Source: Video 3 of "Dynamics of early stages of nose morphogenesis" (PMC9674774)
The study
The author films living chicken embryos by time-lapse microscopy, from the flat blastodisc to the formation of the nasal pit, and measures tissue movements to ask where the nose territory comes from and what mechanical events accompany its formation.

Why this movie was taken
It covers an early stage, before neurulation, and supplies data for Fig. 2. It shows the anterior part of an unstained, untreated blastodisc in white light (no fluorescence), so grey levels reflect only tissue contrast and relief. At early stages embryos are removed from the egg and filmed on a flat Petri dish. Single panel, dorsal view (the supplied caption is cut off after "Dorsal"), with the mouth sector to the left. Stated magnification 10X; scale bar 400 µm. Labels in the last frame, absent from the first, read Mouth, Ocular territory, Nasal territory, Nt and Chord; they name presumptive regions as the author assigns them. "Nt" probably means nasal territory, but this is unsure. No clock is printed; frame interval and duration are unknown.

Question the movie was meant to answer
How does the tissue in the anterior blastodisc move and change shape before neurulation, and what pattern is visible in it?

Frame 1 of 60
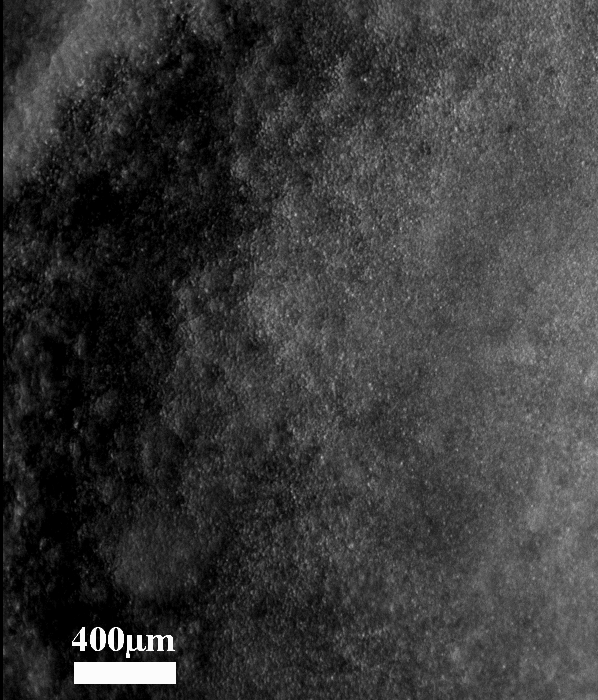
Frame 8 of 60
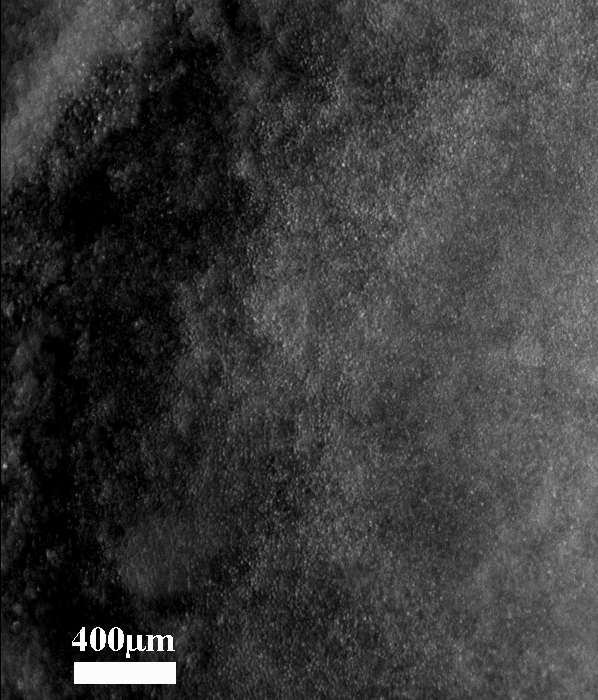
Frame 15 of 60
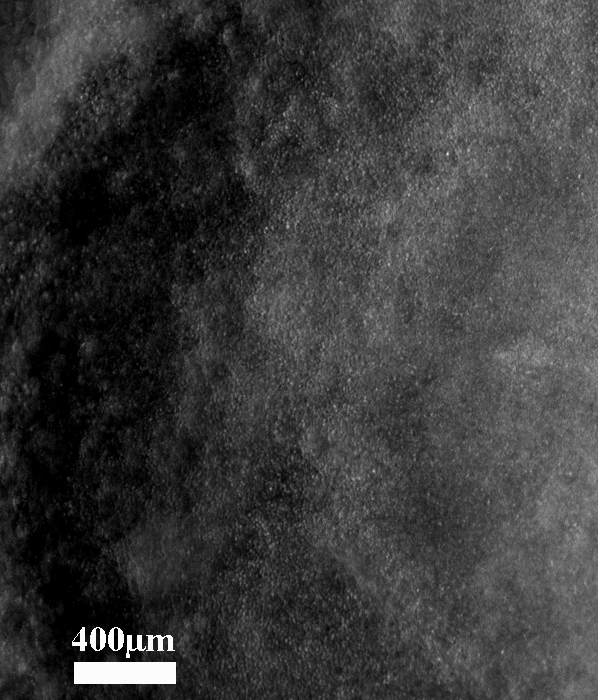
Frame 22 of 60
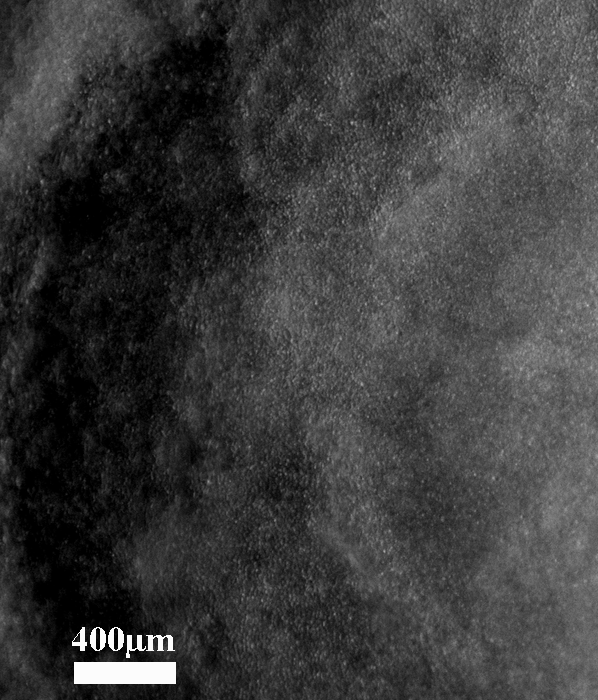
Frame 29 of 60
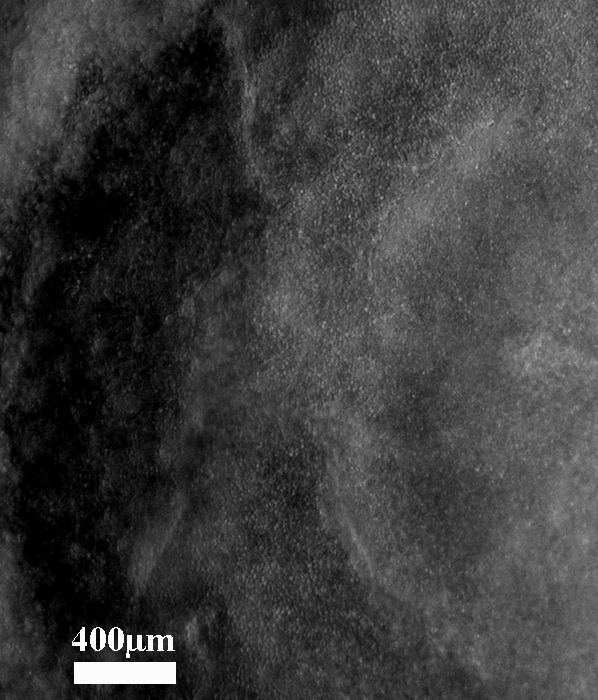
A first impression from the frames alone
The starting border may prefigure the three creases and their last gap. Seen: in frame 1 the border already has a pale projection on one flank, a second projecting pale edge nearer the midline and a dark embayment between them; a separate pale oval about 350 µm across lies on the other flank. One outer crease later sharpens at the first projection, the middle crease along the second edge, and the oval narrows into the opposite outer crease by frames 26-31. The embayment lies about where the last gap closes in frames 45-49. Inference: existing differences in thickness, adhesion or the lower layers may set where bending starts, so the order of assembly would be built in before any crease is visible. Tissue moves tens of micrometres, so coincidence in position is not yet identity of tissue.

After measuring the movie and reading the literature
Folds form near early border, not same cells
In one chick embryo the first three folds in front of the head appear close to irregularities already visible some hours earlier, but for two of the three folds the fine tissue texture came from elsewhere, so the early pattern may mark a place without marking the cells that fold.

In front of the chick head lies a dark zone, probably the thin proamnion, and the head fold rises near its inner edge. Do irregularities of that edge foretell where the fold begins?

The evidence against comes first. The fine texture of only 1 of 3 creases back-tracks to its early edge. The border's shape does not correlate positively with the final crease after detrending, at 3 of 3 thresholds (7). Neither of the 2 usable other movies repeats the match: Video 5 forms a smooth arc on the pale side of its border (21, 29) and Video 6 a smooth arc inside an irregular dark zone (35). Videos 2 and 4 cannot test it (15, 22). A chance test with shifted borders was not made; depth imaging and perturbation cannot be done on this file.

What is seen: frame 1 does show an upper flank, an embayment, a second edge and an oval (1, 5, 10). The fold appears in pieces: lower flank around frames 26-30, upper 33-36, middle 39-45, last gap 44-48 (8). The pieces lie near these features. Upper and middle creases are typically 15-19 px inward, with exceptions of 55-75 px at the upper end, and the gap closes mostly mouthward of the embayment floor (37).

The back-tracking misses have a likely reason. In 3 of 3 border patches coarse and fine patterns move differently before the creases form; at the oval, fine grain moves 19 px toward the midline while the coarse oval moves 10 px inward (37). A synthetic movie with only the fine motion is read correctly at 6 of 6 patches (33). The separation is not confined to the border and the controls are mixed: of 4 interior patches 1 agrees, 2 are intermediate and 1 separates (37). With broader smoothing some points later follow the fine motion (28).

That fine grain is surface ectoderm and the coarse pattern a deeper layer is inference; slowly changing relief fits nearly as well. Convergence of anterior epiblast to the head axis is known from labelled cells (39) and fits the fine motion. No cause was tested.

The source paper already says the embryo folds along lines that sharpen; Fig. 2, made from this movie, shows start, end and segmented creases (4, 27). Crease order, back-tracking and the coarse/fine difference are not in the parts I read. Scale bars in movie and Fig. 2a seem to differ about 2.8-fold (4).

My judgement: most of the coincidence is ordinary, a head fold forming near an anatomical boundary. 'Premarked tissue' fails for 2 of 3 creases; 'premarked place' remains a rough coincidence in one embryo.

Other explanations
These are not all exclusive, so they need not sum to 100%.
1) Nearness is anatomical: the head fold forms at the proamnion edge and oblique light shows its parts unevenly. For: double-slit lighting (14), smooth arcs in 2 of 2 usable movies (21, 35), consistent inward offset (37). Against: three segments each lie near a separate early feature, in one embryo. ~65%.
2) Material prepattern in the tracked tissue. For: 1 of 3 creases, the middle (9). Against: 2 of 3 creases, and fine texture moves past tip and oval (28, 37). ~8%.
3) Fixed shading, dirt or dish background. For: nearly no motion in y at tip and oval; coarse motion is +8 to +15 px in x at tip, oval and mouth, a shared direction that a moving background could also give. Against: the frame does not drift (2), the rim's coarse pattern moves the other way (37), and the oval fades as the crease appears (10). ~10%.
4) Shading of slowly changing relief, which need not move with cells. For: white light and bending tissue. Against: coherent oval movement, correlation 0.91. Not separable without depth imaging. ~30%.
5) Tracker error. For: displacements along bright ridges are prone to aperture error, and one-shot fine correlations are weak. Against: low loop error, fine NCC agrees with flow at the tested points (28), separation precedes the ridges. ~12%.

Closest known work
PMC9674774 (source, opened): nearest. Same embryo; claims folding follows pre-existing lines. Left over as new: crease order, back-tracking by crease, and the coarse/fine difference at the border, all in one embryo.
PMC9017232 (Yoshihi et al. 2022, opened by passages): anterior epiblast cells migrate collectively to the head axis at stages 5-7, 70-110 um/h. Same kind of convergence as the fine texture here; no test of head-fold position in the passages read.
PMC9581324 (review, same group, opened by passages): epiblast gathers onto anterior mesendoderm; no fold test in the passages read.
PMC3960272 (opened by passages): proamnion as a two-layered membrane into which the head later sinks; anatomy relevant, later stage.
Searches on head-fold mechanics, foregut and lower-layer movement (18-20, 23, 31, 32, 36, 38) gave no closer open paper. Head-fold mechanics papers that I recall were not found or read, so absence is not shown.

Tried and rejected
Threshold border against final crease: raw correlations 0.43, -0.03, -0.16 and detrended -0.15, -0.28, -0.26; counts against shape prefiguring (7). Maximum-gradient border jumped between edges (7). Gradient profile at back-tracked creases: only the middle had a local high at zero, with a larger one at +50 px; upper and lower peaked far off (+60, -60 px) (9). Gradient at the unmoved crease places: peaks at -20 or beyond for upper (largest at +75), +40 middle, -35 lower, +5 gap; mostly not at zero (9). First coarse/fine script crashed after six patches, repeated in a check. Rim at frame 25 gave an unreliable large jump and was ignored. Video 5: 16-frame back-track, loop error 0.4 px, with two or three outlying fold points on the right (29).
Correction: my first version said seven hours earlier; 7 h is the stated length of the movie. At uniform spacing over 49 frames, creases start roughly 3.5-6.5 h after frame 1.

